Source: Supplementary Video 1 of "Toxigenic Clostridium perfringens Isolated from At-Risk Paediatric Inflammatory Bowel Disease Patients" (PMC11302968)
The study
The authors culture bacteria from gut biopsies of children seen at a gastroenterology clinic, isolate C. perfringens strains, and test how the fluid from their cultures (supernatant) affects several human and mouse cell types.

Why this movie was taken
It is part of the tests on gut epithelial cells. A layer of Caco2 cells (human colonic epithelial line) is incubated with 10% supernatant from strain Cp-6771, grown overnight in BHI medium. Grey is phase contrast. Green is YO-PRO-1 (1 µM), a nucleic acid dye normally kept out of viable cells, used to report membrane permeability. Single panel, no untreated control in view. Incucyte S3, 20× objective. The printed clock (hh:mm:ss) runs from 0 to 22 h over 42 frames; the methods give one image every 20–30 min, so the exact interval is unsure. Scale bar 100 µm.

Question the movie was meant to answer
Do the shape and coverage of the cell layer, and the dye signal in the cells, change over time with the supernatant, and if so when and where?

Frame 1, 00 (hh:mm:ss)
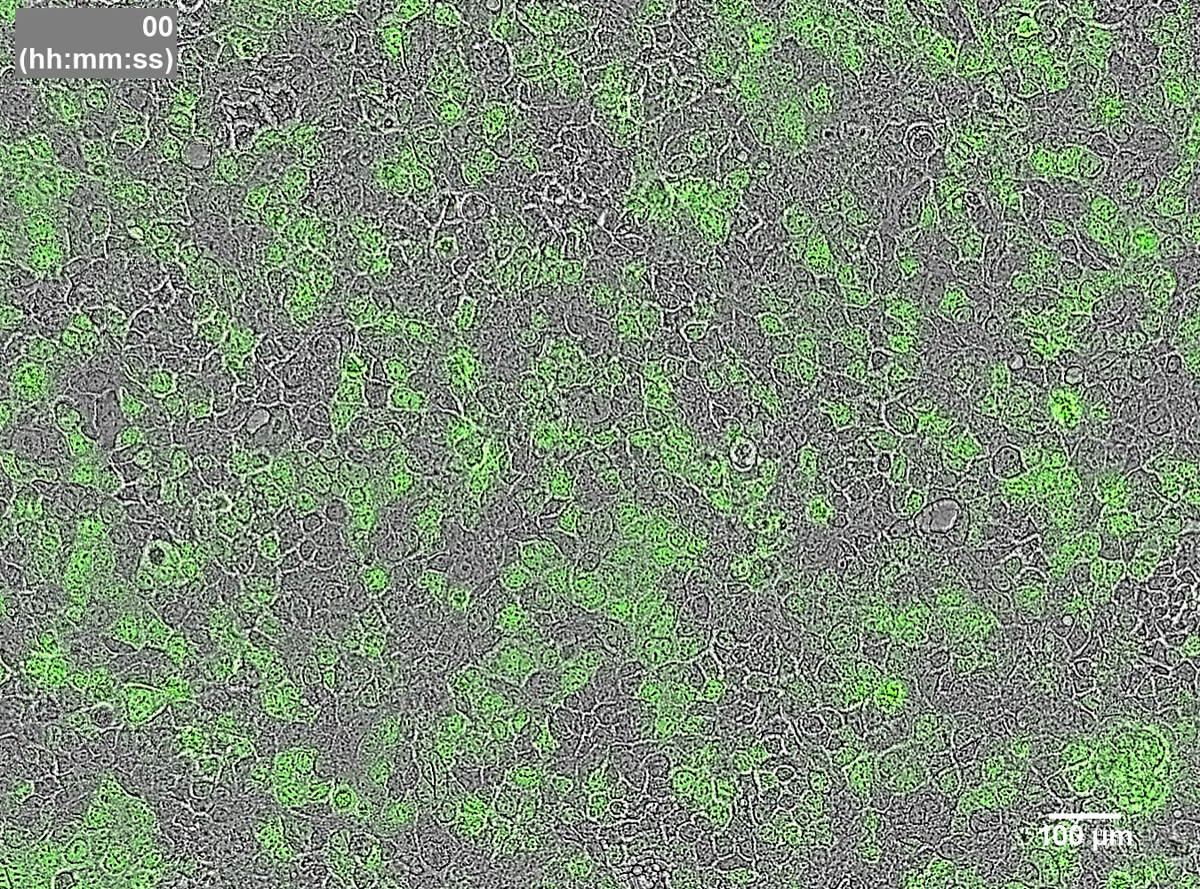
Caco2 cells, a human colonic epithelial line, form a continuous sheet that models the gut lining. In such epithelia, tight and adherens junctions bind neighbours together and seal the gaps between them, while each intact plasma membrane keeps YO-PRO-1 away from the nucleic acids it lights up on. The layer now faces whatever strain Cp-6771 secreted overnight. C. perfringens strains can release perfringolysin O, which forms pores in cholesterol-rich membranes, and alpha-toxin, a phospholipase that attacks membrane lipids; which of these this supernatant carries is not given. The experiment asks whether membranes leak and whether the sheet holds.

At clock 00 the sheet is essentially confluent: cells of varied size meet along closed, polygonal borders, with only a few rounded cells and small vacuole- or dome-like structures among them, and no sign of retraction. Yet many cells, singly and in patches beside dark neighbours, already carry signal. It is mostly weak and spread across the cell body rather than concentrated in a compact nucleus, with only a few brighter cells. This could be autofluorescence, limited dye uptake or very early permeabilisation. Without an untreated control it cannot be called death, so it serves as the baseline for later change.

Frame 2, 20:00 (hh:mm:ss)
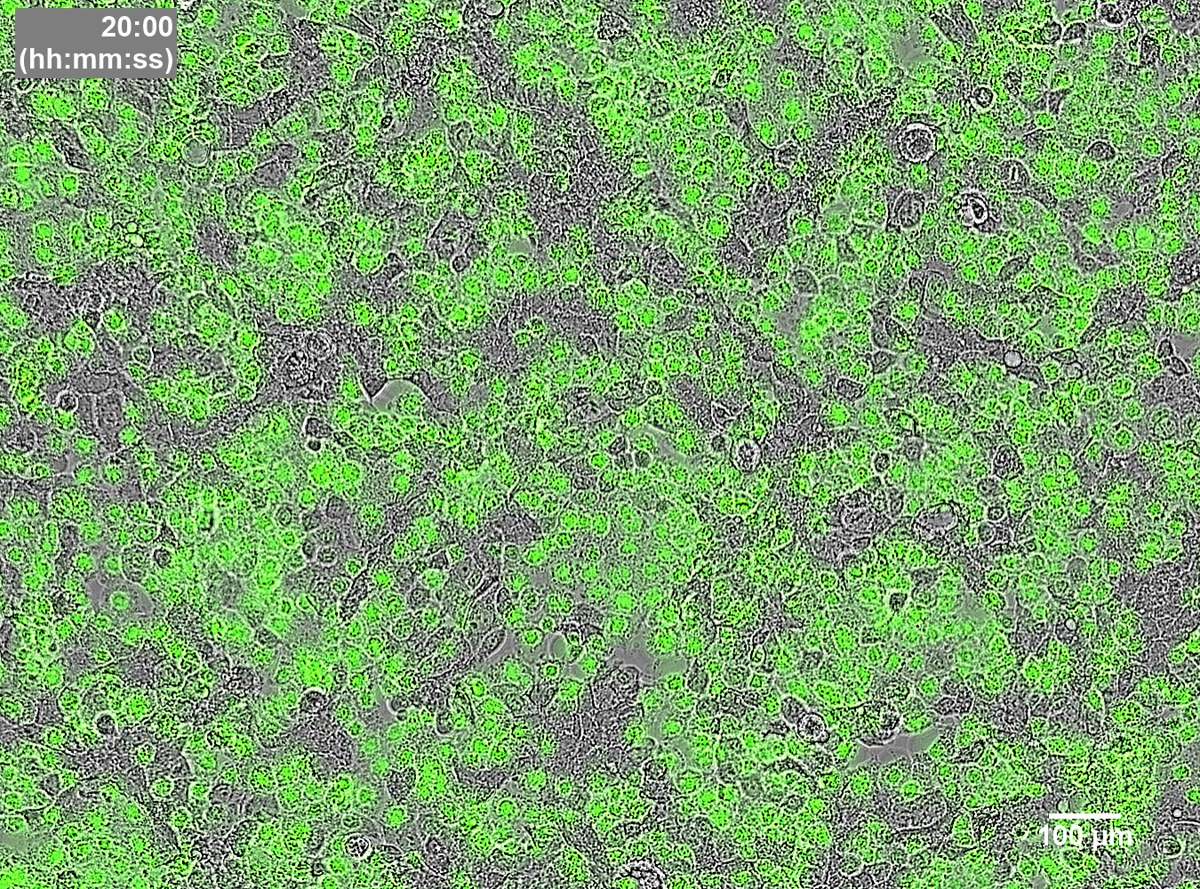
Caco2 membranes across most of the sheet have become permeable. The clock's 20:00 is probably 20 minutes, given the 20–30 min imaging interval and the same vacuole- and dome-like structures still in place. YO-PRO-1 now marks many compact, round nuclei where the baseline signal was weak and spread through cell bodies, so the dye is reaching nuclear nucleic acid in far more cells.

The cells change shape too: polygonal borders give way to rounded, granular bodies, and smooth, featureless areas with curved rims appear between or around them. These may be swollen membrane blebs or small gaps where cells pulled back. The sheet still covers nearly the whole field, so this is injury in place rather than wholesale detachment.

If the clock reading is right, this speed favours direct membrane attack, by a pore-former or a phospholipase, over apoptosis, which usually takes hours, but neither toxin is identified. Patches of dark cells remain, perhaps more resistant or less exposed.

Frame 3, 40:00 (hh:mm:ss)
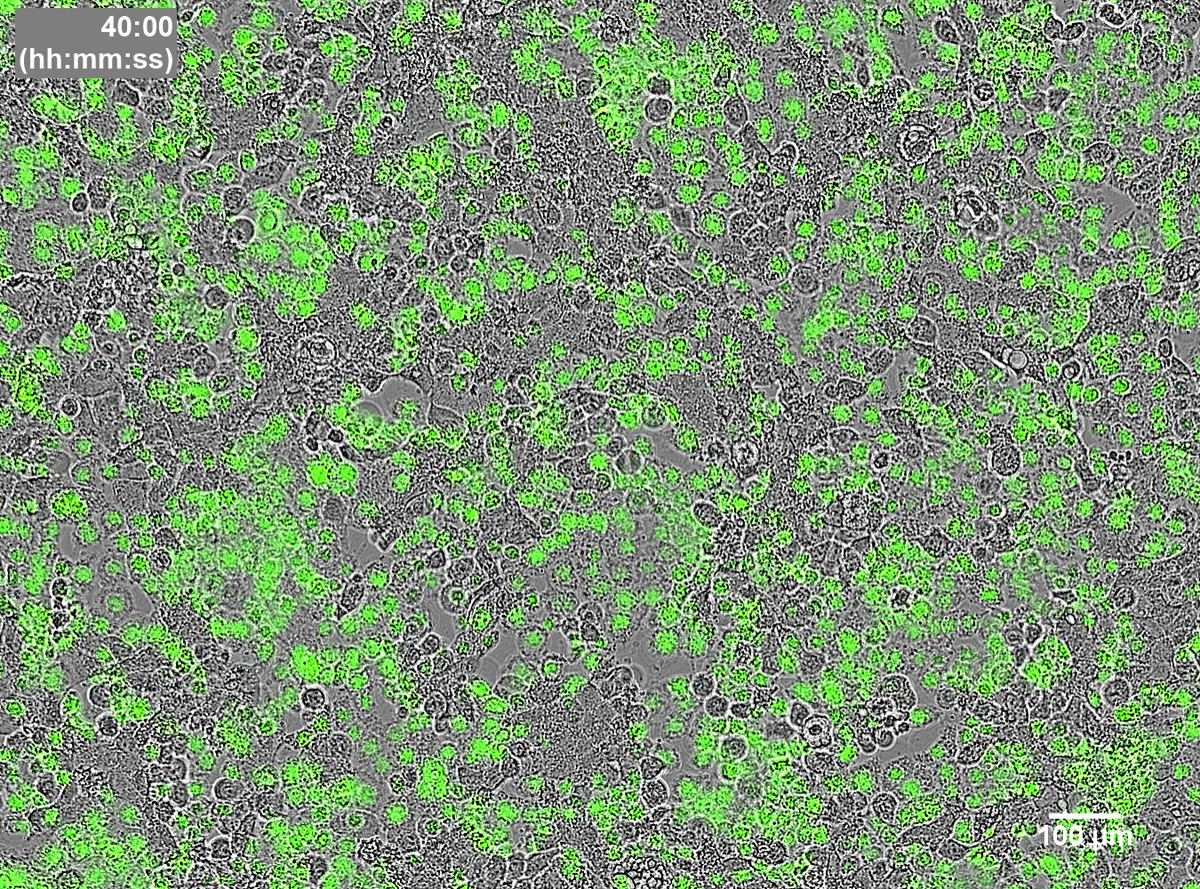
The permeabilised Caco2 cells are now breaking down, and the sheet is losing cohesion. YO-PRO-1 has faded from many cell bodies but persists in round nuclei, now spaced apart amid granular, poorly bordered material. Total signal falls, but this is unlikely to be recovery, because the cells have not regained their polygonal outlines. More likely, cytoplasm and its dye-binding RNA leaked out or were degraded, leaving nuclei in collapsed remnants. Blurred signal patches may be cells lifting out of focus.

Several smooth areas seen at 20:00 have widened between retreating cells, so most are probably gaps exposing the substrate rather than blebs. Beside them, more cells stand out as rounded, sharply rimmed bodies without dye. These have probably lost adhesion while their membranes still exclude YO-PRO-1, though cells that have lost dye-binding nucleic acid would look the same. The gaps suggest local barrier failure, but most of the field is still covered by cells or their remnants.

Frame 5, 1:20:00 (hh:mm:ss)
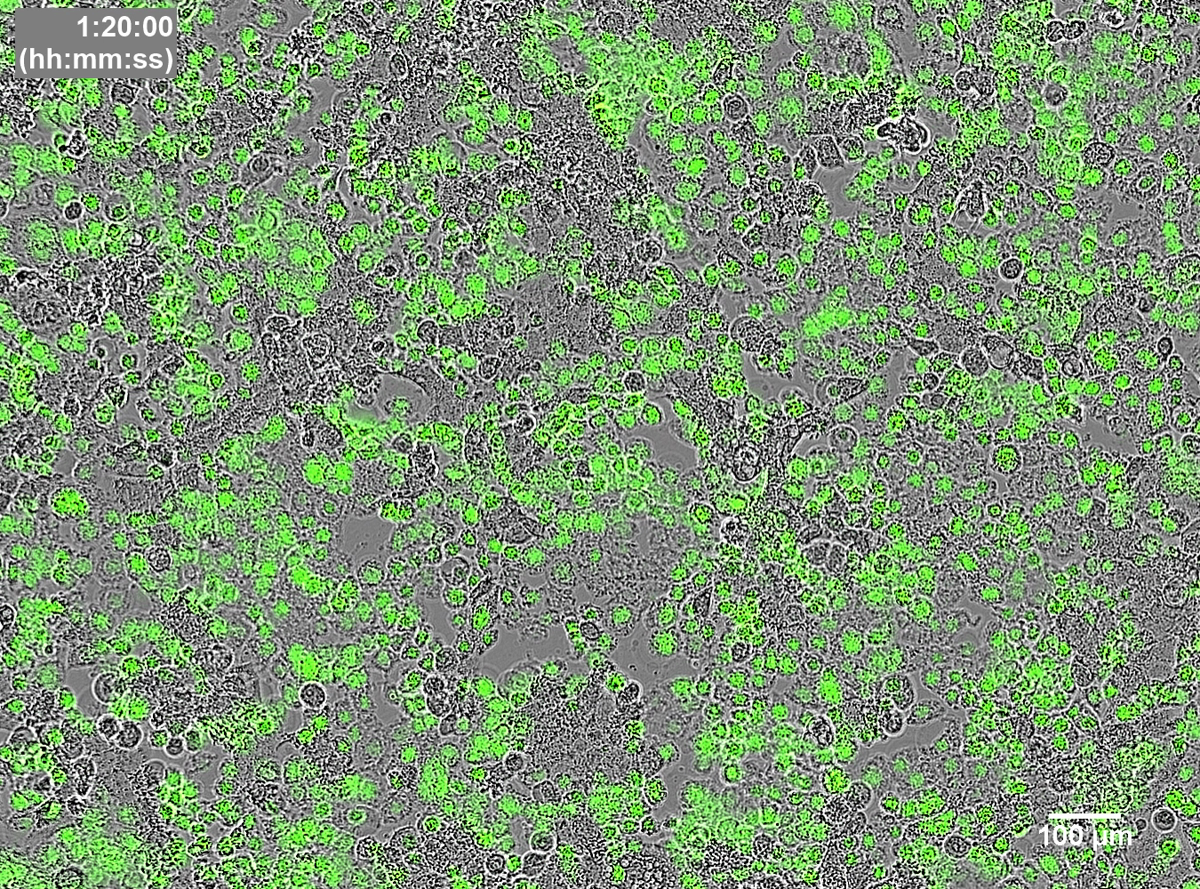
Membrane failure is now reaching Caco2 cells that had held out, while the sheet keeps pulling apart. At least one large, rounded cell that excluded YO-PRO-1 at 40:00 now carries bright signal in the same place. This supports the earlier view that some dye-free rounded cells were still intact: they loosen first and leak later. A minority remain unlabelled.

The total signal barely changes, but where the dye was diffuse or patchy it now resolves more often into separate, compact nuclei set in granular remnants, consistent with continued loss of cytoplasm and its RNA, though settling back into focus could contribute. Bare substrate more than doubles, from under 1% of the field to nearly 2%, as several gaps widen or join while others hardly change. Permeabilisation thus came first and the opening of the sheet lags behind it, so the cells are probably retracting locally as their junctions and adhesions fail. Most remnants stay attached, and barrier loss therefore does not require the sheet to detach. The clock's change to 1:20:00 confirms that 20:00 meant 20 minutes, strengthening the case for rapid, direct membrane damage.

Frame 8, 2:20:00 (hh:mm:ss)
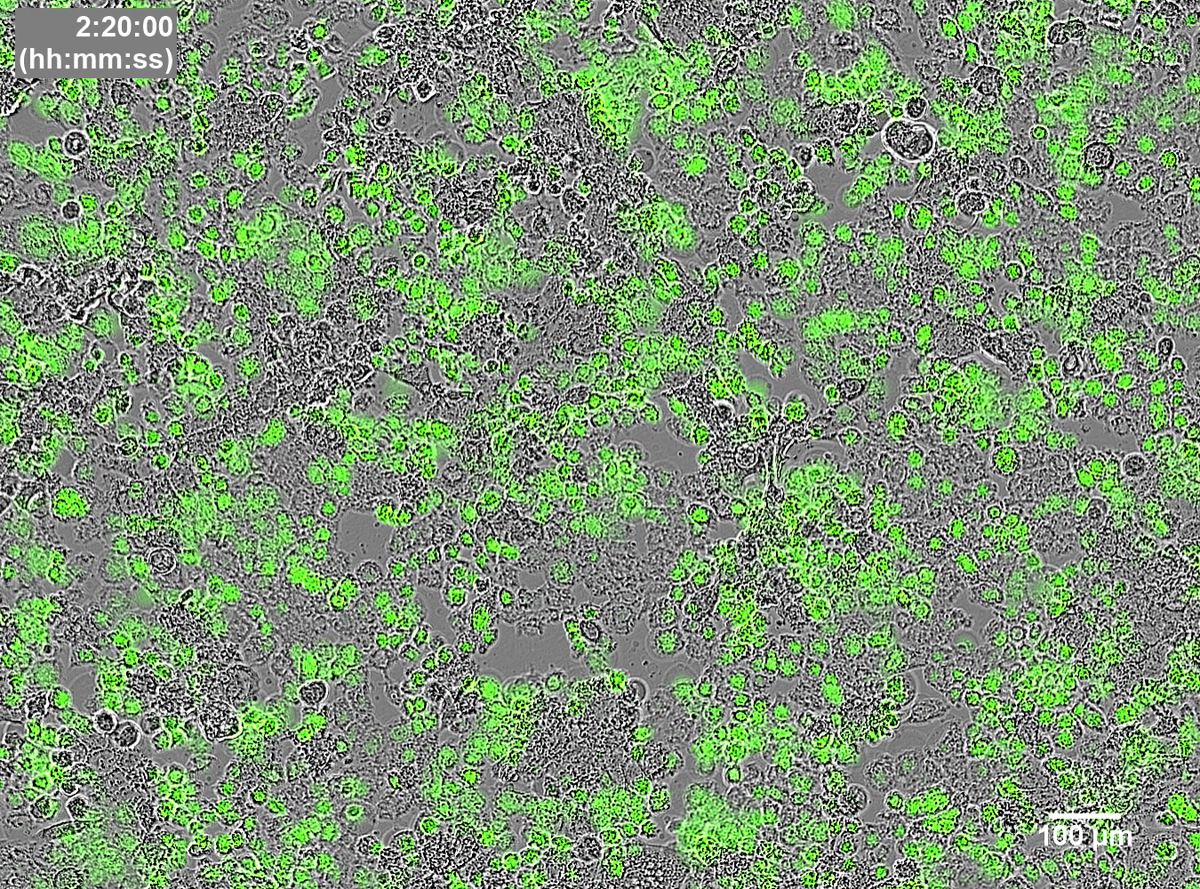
Caco2 remnants are now being drawn into clumps more than they are being newly permeabilised: total YO-PRO-1 signal is level while bare substrate grows from about 2% to 3% of the field. Some gaps have widened and rounded, including one near the centre of the layer, while others have barely moved. Beside that central gap, cell material has stretched into thin, taut strands, so neighbouring islands are probably still tethered as they pull apart. This could be residual actomyosin tension in surviving cells or passive recoil of dead cytoskeleton. Signal is becoming patchier, with crowded or blurred nuclei where islands have thickened or lifted.

The remaining holdouts are still being lost: in a cluster below the strands, large dye-free rounded cells have given way to many YO-PRO-1-positive nuclei, though nuclei carried in by contraction may contribute. Elsewhere, in the upper right, a crumpled dye-free body has rounded into a smooth, sharply rimmed mass some 60–70 µm across. That is two to three times the width of nearby rounded cells, so it is probably a ball of several cells rather than one swollen cell. Compaction or osmotic swelling behind membranes that still exclude the dye could round it. Most remnants remain attached, so the first, rapid membrane injury is now followed by slower mechanical collapse.

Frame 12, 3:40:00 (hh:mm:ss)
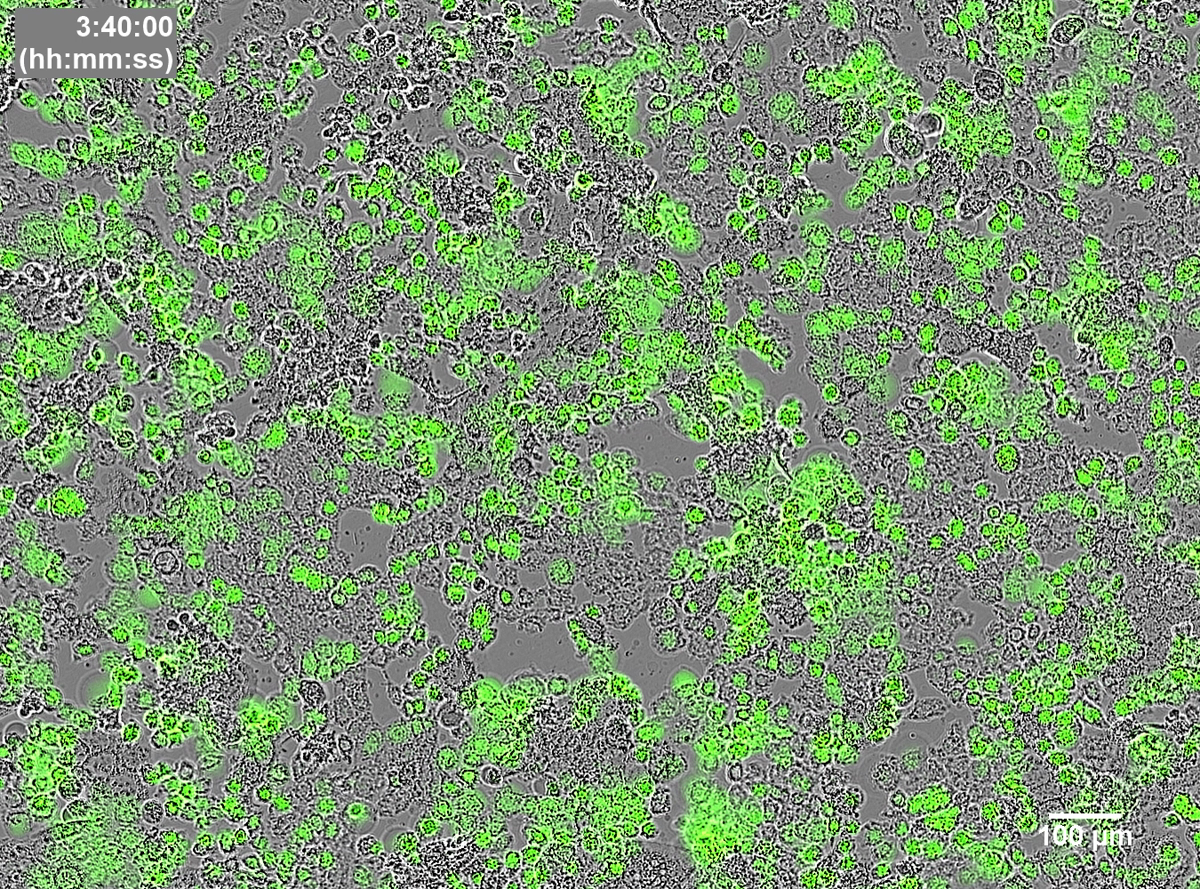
The fates of the dye-excluding Caco2 cells are now diverging: some leak, while others stay dye-free and flatten. Of a rounded pair in the lower left, one turned brightly YO-PRO-1-positive between 2:40 and 3:00 as it shrank, while its partner lost its sharp rim without signal. A nearby rounded, dye-free cell kept its rim until 3:20, then flattened against its neighbour and became angular and granular, still without signal. A lost rim alone therefore does not show rupture: it may mean collapse, or a living cell settling down.

The rounded multicellular body in the upper right has begun to leak, with faint signal inside it from about 3:00, beside a smaller, still dye-free sphere.

Other cells look more like survivors. At the left and lower left, flat, dye-free cells show clear nuclei ringed by granules, features that the permeabilised remnants have lost. They probably still have intact membranes, although no marker here proves viability.

The strands beside the central gap have shortened and the cluster below them is more crowded, so that tether has probably recoiled or partly given way. The central gap has roughly doubled, and bare substrate across the field has grown from about 3% to 4.4%, so retraction has not yet slowed. Most remnants still adhere.

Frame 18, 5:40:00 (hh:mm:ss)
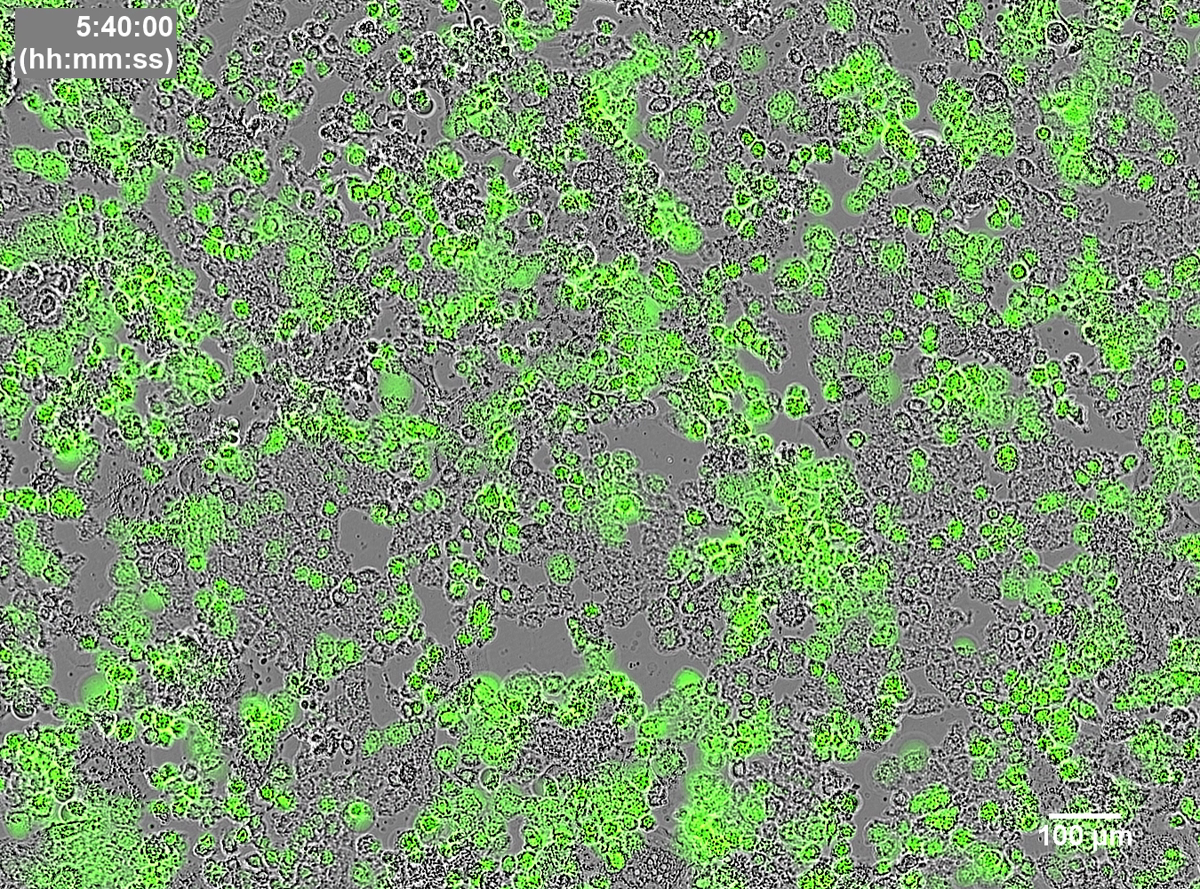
Most of the Caco2 layer is now permeabilised material that stays attached, but a dye-excluding minority is spreading, so some cells are probably alive. A rounded, dye-free cell at the right of the central gap has flattened into a triangle with drawn-out corners on bare substrate, as an adhering cell does. Near the left-hand gap, flat cells with visible nuclei and no dye extend a thin margin that reduces the clear area beside them. This looks like local re-spreading, although no gap is sealed.

Other holdouts fail. The rounded multicellular mass in the upper right fills strongly with YO-PRO-1 between 3:40 and 4:20 and then stays bright, fixed in place and less sharply rimmed: its membranes failed without the body detaching or bursting. Its smaller, dye-free companion sphere collapses, leaving a curved rim. In the lower left, the cell that had flattened breaks into dark, rounded blebs from 5:00 with little dye, so flattening did not guarantee survival.

Near the left edge, a patch of sharply rimmed, mostly dye-free cells has thinned as positive nuclei appeared, and total signal has crept up since 1:00, consistent with staggered membrane failure, although crowding of nuclei in clumps may add to it. The strands beside the central gap are gone. Bare substrate still grows, but less than half as fast as before 3:40, probably because little tension remains.

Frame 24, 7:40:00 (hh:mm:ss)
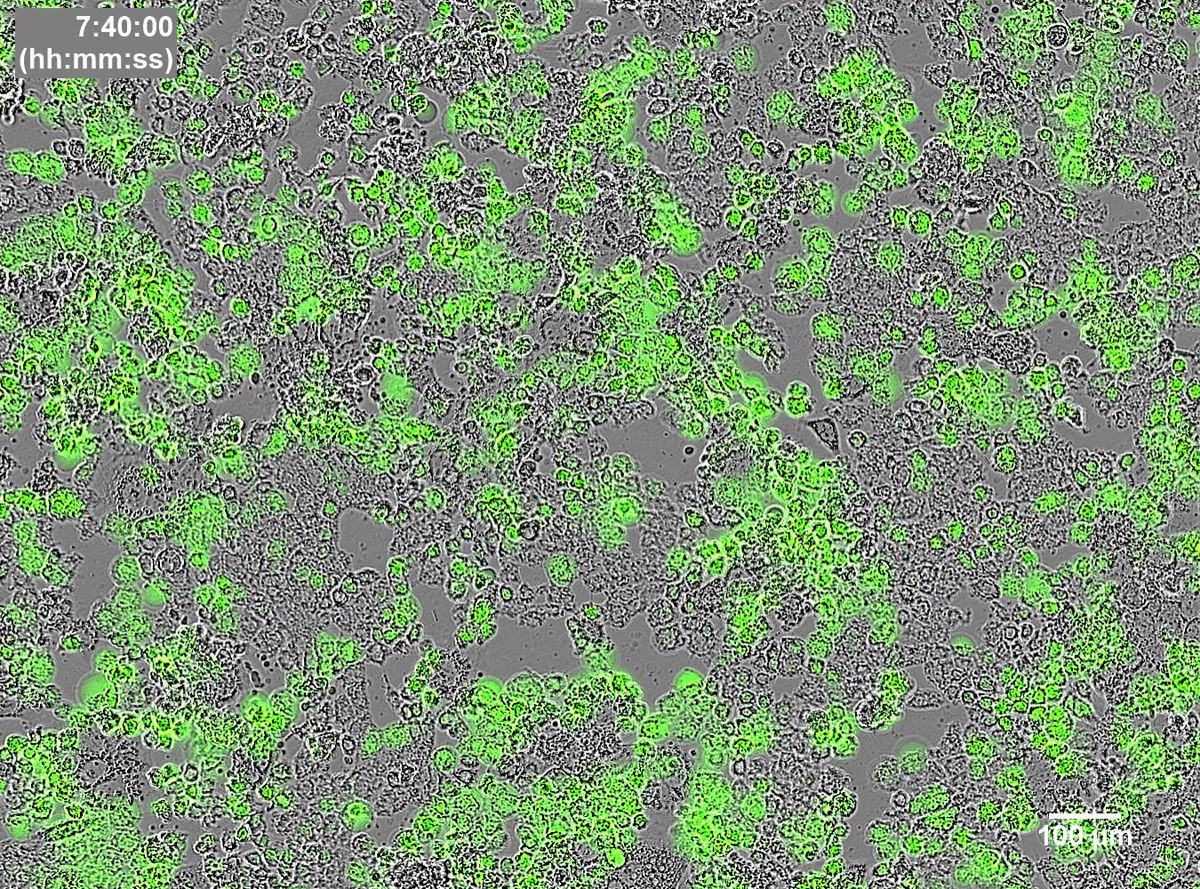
Most of the Caco2 layer is inert, permeabilised remnant, but the surviving minority keeps moving, so the culture is not uniformly dead. The dye-free cell at the right of the central gap is now a sharp-edged triangle with thin processes at its corners, having held its shape and excluded YO-PRO-1 throughout, as an attached living cell would. The flat, nucleated cells beside the left-hand gap spread farthest at about 7:00 and their margin then starts to draw back, so that gap first shrinks and then begins to reopen.

Above and to the left of the central gap, a smooth, clear opening with a bright, stretched border appears at 7:00, narrows by 7:20 and is filled by 7:40. It matches bare substrate in texture and brightness, so it was most likely a small tear that pulled shut, perhaps by movement of the flat dye-free cells next to it, although a clear bleb that collapsed would look similar.

The curved rim left by the companion sphere in the upper right has gone, but the larger mass beside it remains brightly labelled. A gap next to it has about doubled since 5:40. Elsewhere YO-PRO-1 is slightly sparser, including in the cluster below the central gap, probably through loss of nucleic acid or shifting remnants rather than recovery.

